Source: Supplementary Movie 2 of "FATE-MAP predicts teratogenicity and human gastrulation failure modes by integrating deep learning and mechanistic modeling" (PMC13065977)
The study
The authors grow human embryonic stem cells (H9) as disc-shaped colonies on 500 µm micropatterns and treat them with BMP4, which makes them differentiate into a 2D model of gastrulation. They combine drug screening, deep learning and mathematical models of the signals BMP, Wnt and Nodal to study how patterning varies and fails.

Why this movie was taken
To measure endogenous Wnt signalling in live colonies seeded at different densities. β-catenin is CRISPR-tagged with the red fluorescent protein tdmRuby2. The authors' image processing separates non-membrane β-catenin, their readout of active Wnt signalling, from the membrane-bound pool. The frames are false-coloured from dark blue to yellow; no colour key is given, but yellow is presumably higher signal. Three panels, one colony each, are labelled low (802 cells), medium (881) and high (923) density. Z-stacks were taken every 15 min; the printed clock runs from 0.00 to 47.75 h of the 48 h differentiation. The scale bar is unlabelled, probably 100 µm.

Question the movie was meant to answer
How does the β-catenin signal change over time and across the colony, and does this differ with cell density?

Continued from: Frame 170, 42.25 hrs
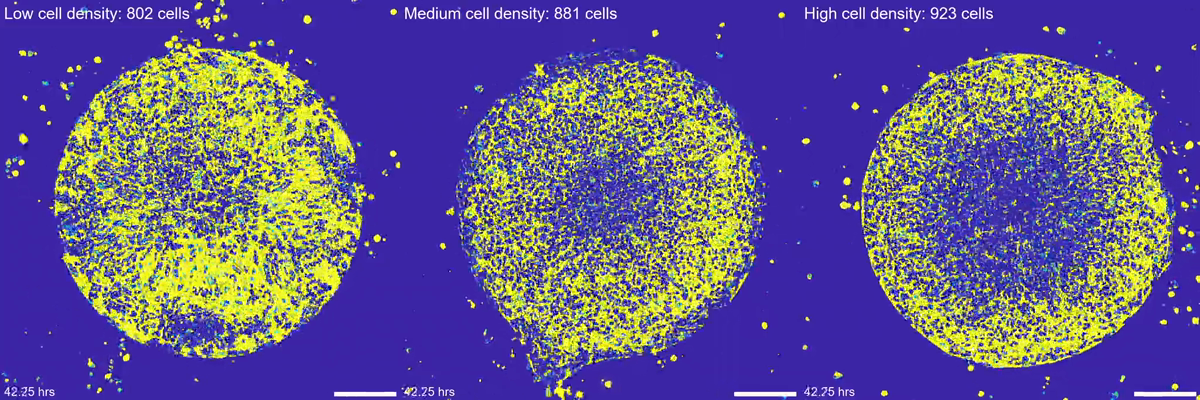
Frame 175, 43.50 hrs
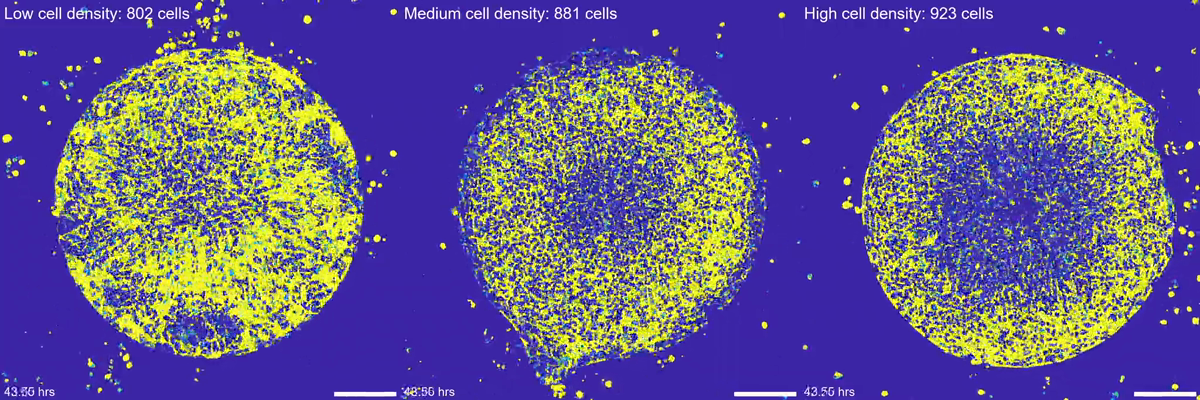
The low-density colony gives more support for a low-signal zone outside its filled cells, and the medium colony's rim keeps losing β-catenin. In the low-density colony, the marginal pocket noted earlier becomes rounder and more sharply bounded, with fine mesh inside and a thin edge line outside. From about 42.75 h, a second, smaller dim patch becomes clearer further along the same margin. Outer cells here may be lowering free β-catenin, as expected of an extra-embryonic-like rim, but separate pockets are not a ring, and local thinning or looser packing could produce them too.

In the former core, fine mesh still surrounds small, shifting gaps with no lasting filled interiors. The streaks pointing toward it become shorter and less aligned from about 43 h, so the radial stretching or tension I suggested was probably temporary.

In the medium colony, the flap draws back into a narrow peak, and the fainter margin is now visible along much of the disc. A rim losing signal on many sides fits outer cells leaving the Wnt-high state better than one local retraction does, but thinner, spreading cells could also dim it. The high-density core remains widest and dimmest as its outer band continues to creep inward.

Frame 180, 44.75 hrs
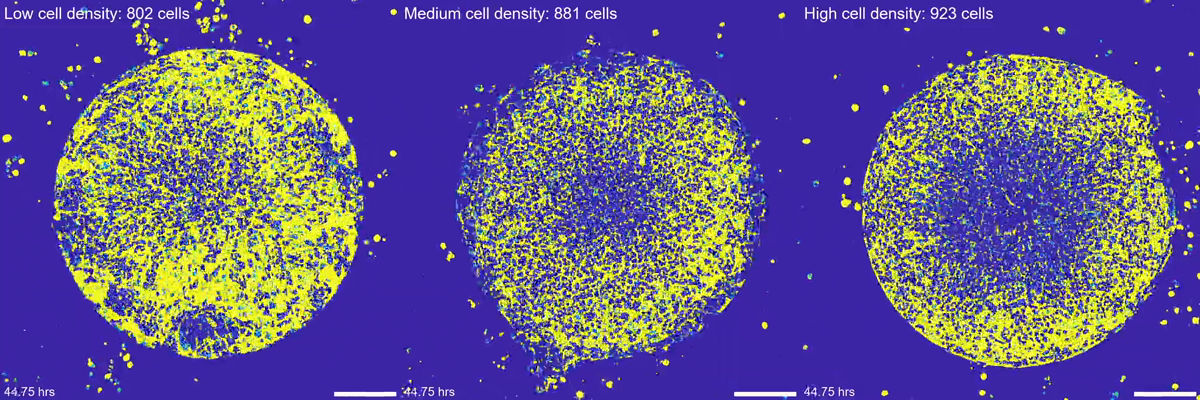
The medium colony loses β-catenin across its outer cells, while the low-density colony changes little overall. In the medium colony, the faint margin deepens and the annulus inside it also dims, whereas the other two colonies do not. A fall limited to one colony and greatest at its rim suggests that outer cells are lowering free β-catenin or thinning. Published colonies also show a slight fall in peak signal after 40 h (PMC6814242). The narrow peak at its outgrowth shortens and breaks into a loose tuft, probably by retraction and cell detachment.

In the low-density colony, filled patches around the former core come and go between time points without a lasting gain, leaving a central, soft-edged, slightly dimmer zone of fine mesh. The loss of the core noted at 41 h was therefore only partial. The round marginal pocket persists, bordered by filled cells, and smaller dim patches remain along other stretches of margin, still without forming a continuous outer rim.

The high-density edge smooths as its notch becomes shallower, while its core stays widest and dimmest.

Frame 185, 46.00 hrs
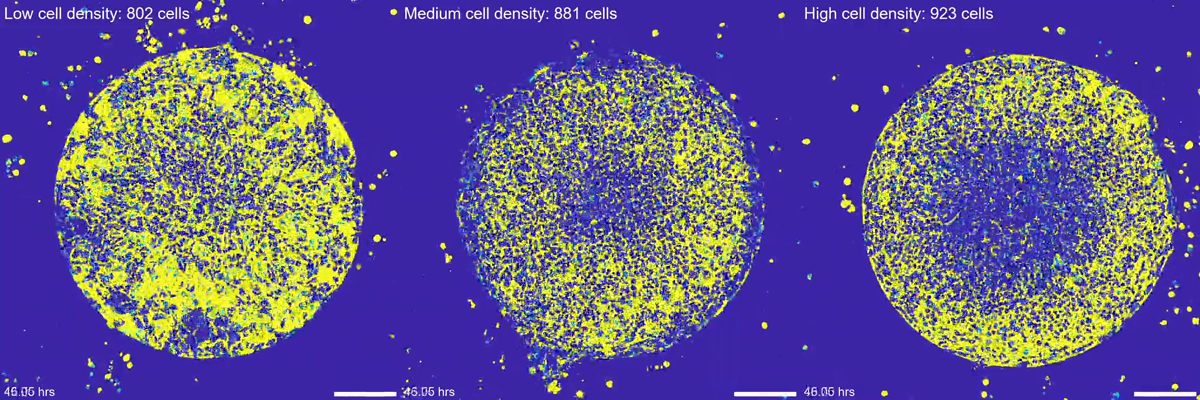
The medium colony's β-catenin zone is shifting inward, while the low- and high-density colonies mostly keep their patterns. Medium outer cells go on fading, leaving a pale rim around much of the disc, and the annulus inside is dimmer than before but reaches slightly further toward the centre, so its core narrows. Outer cells moving toward an extra-embryonic-like state while the Wnt domain spreads inward would produce this; thinning of the spread margin is an alternative. Its tuft compacts into fragments at and beyond the margin, consistent with continuing retraction and detachment.

In the low-density colony, filled patches around the former core still come and go, and the core remains a fine-meshed, soft-edged zone, so a weak inside-outside pattern remains. The round marginal pocket shrinks unevenly to a smaller, irregular gap as filled cells close in from its sides. Neighbouring cells may be moving into it or its own cells regaining β-catenin, which weakens the case for it marking a fixed extra-embryonic-like rim.

The high-density core stays widest and dimmest, so its density-linked pattern is the most durable.

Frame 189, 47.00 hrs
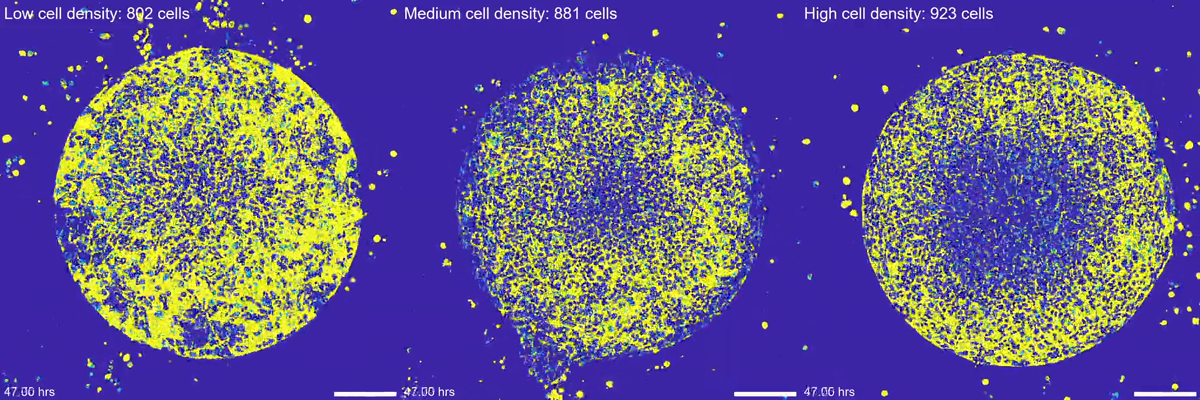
The low-density colony modestly strengthens its inside-outside contrast: from about 46.5 h, cells on one flank and along parts of the margin merge into broader filled patches, while the core keeps its fine mesh and soft edge. Patch solidity has fluctuated before, so this is probably packing or sheet thickness, although a local rise in free β-catenin remains possible. The older marginal pocket stays small and irregular, while dim areas elsewhere along the margin persist or become clearer, some behind a thin, strong edge. Low-signal outer cells thus recur without forming a continuous ring.

In the medium colony, cells rebuild a tapering, finely meshed outgrowth from the compacted tuft, so spreading resumes and detachment was not the whole story at 46 h. Its dimmed annulus now lies inside a fainter margin along most of the disc, a possible extra-embryonic-like rim or simply thinner, spreading cells, and its small core keeps narrowing as mesh advances inward.

The high-density core remains widest and dimmest, and its inner border hardly moves over this hour.

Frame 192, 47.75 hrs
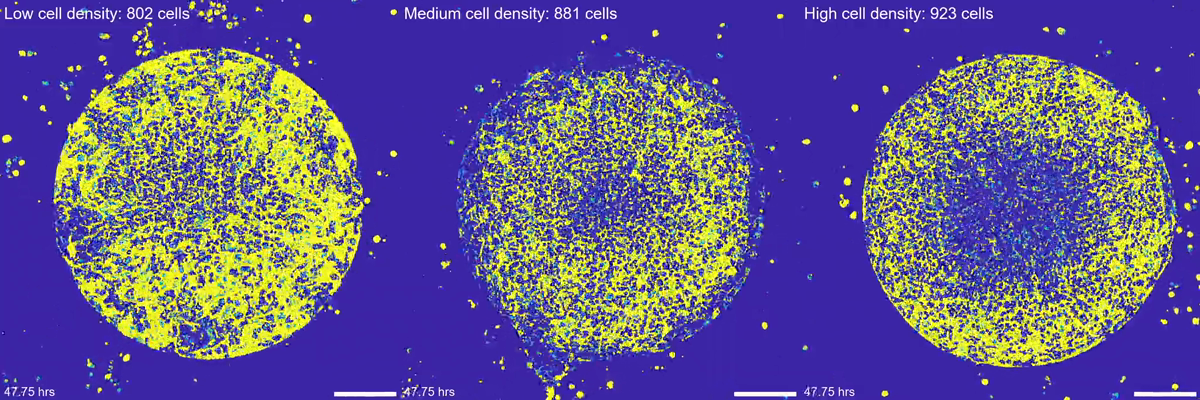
The colonies end differentiation with distinct β-catenin patterns. In the low-density colony, cells on the filled flank stay merged to the end, although solidity elsewhere fluctuates. Its core keeps a mesh around dark interiors, so cells there probably maintain junctions while degrading free β-catenin. Dim marginal areas persist without forming a ring. In the medium colony, the outgrowth rebuilt by 47 h shrinks again into a short tuft, while a dimmed annulus lies between a pale rim and a small dim core that is still narrowing. The high-density colony keeps the widest, dimmest core.

Across the movie, mesh formed first at high density, central cells then lost signal, and the zone of outer signal spread inward at every density. The inner border moved from about 165 to 50 µm from the centre at low density, 120 to 70 at medium, and, after first retreating to about 170, to 130 at high density. This fits a Wnt wave that starts earlier and penetrates deeper in sparser colonies, with dense cells restricting BMP-induced Wnt to the periphery. One colony per density and residual junctional signal leave that unproven.

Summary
In these hESC colonies, cells degrade free β-catenin unless Wnt blocks its destruction complex, while junctions hold a separate pool. At 0–6 h the cells show only broken, border-like signal, and the medium and high-density discs contract by about 5% before re-spreading from 6–8 h. They then knit a mesh, first at high density (two-thirds covered by 12 h), then medium (15 h) and low (about 19 h), probably as junctions mature. From about 20 h, central cells in the medium and high colonies lose signal while outer cells gain it; the low colony follows from about 24 h.

The outer β-catenin zone then spreads inward at every density. Its inner border moves from about 165 to 92 µm from the centre at low density between 24 and 31 h, then more slowly to about 50 µm. At medium density it moves from about 115 to 70 µm between 31 and 47.75 h, and at high density from about 170 to 130 µm after 33 h. Published colonies show the same inward Wnt wave (about 6 µm/h, PMC6814242). From about 38 h the medium colony's rim fades. Margins repeatedly spread, retract and smooth.

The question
Largely answered for this readout. β-catenin goes from sparse to a mesh, then to high outside and low inside, with the high zone moving inward. Equal filling of outer cells (30% of area strongly labelled) is reached at about 25 h at low, 29.5 h at medium and 35 h at high density, and the final dim core is smallest at low and largest at high density. Earlier onset and deeper penetration in sparser colonies fit dense cells confining BMP-induced Wnt to the periphery. Speed supports this less clearly: low is fastest (about 12 µm/h at first), but medium and high are similar (2.5–3 µm/h). There is one colony per density, counts differ by only about 15%, the display saturates, and the signal still outlines cells, especially in the late low-density core. Junctions, packing or sheet thickness may therefore contribute.

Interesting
Dense colonies form a mesh earlier yet end with less central signal (12 versus 27.75–47.75 h). Early packing may build junctions that keep BMP from its basolateral receptors (PMC6778081). I am fairly sure of the order and unsure of the cause. Blocking E-cadherin, or imaging ZO-1 with pSMAD1/5, would test it.

The medium colony's rim loses more than half its strongly labelled area between 34 and 46 h while its inner border advances; low-density margins have only dim pockets (43.5 h). Outer cells may be leaving the Wnt-high state as extra-embryonic-like cells, or may simply thin. I am sure of the fading, not of its meaning. Endpoint staining for ISL1, GATA3 and Brachyury, with z-height maps, would separate these.

The medium colony's outgrowth repeatedly spreads, retracts and condenses, and dense signal sits at its base for about six hours (32–38 h) before loosening. This suggests edge tension can mimic Wnt gain through crowding. I am fairly sure of the cycling, less of its cause. Blebbistatin, with a TCF reporter and a membrane marker, would test it.

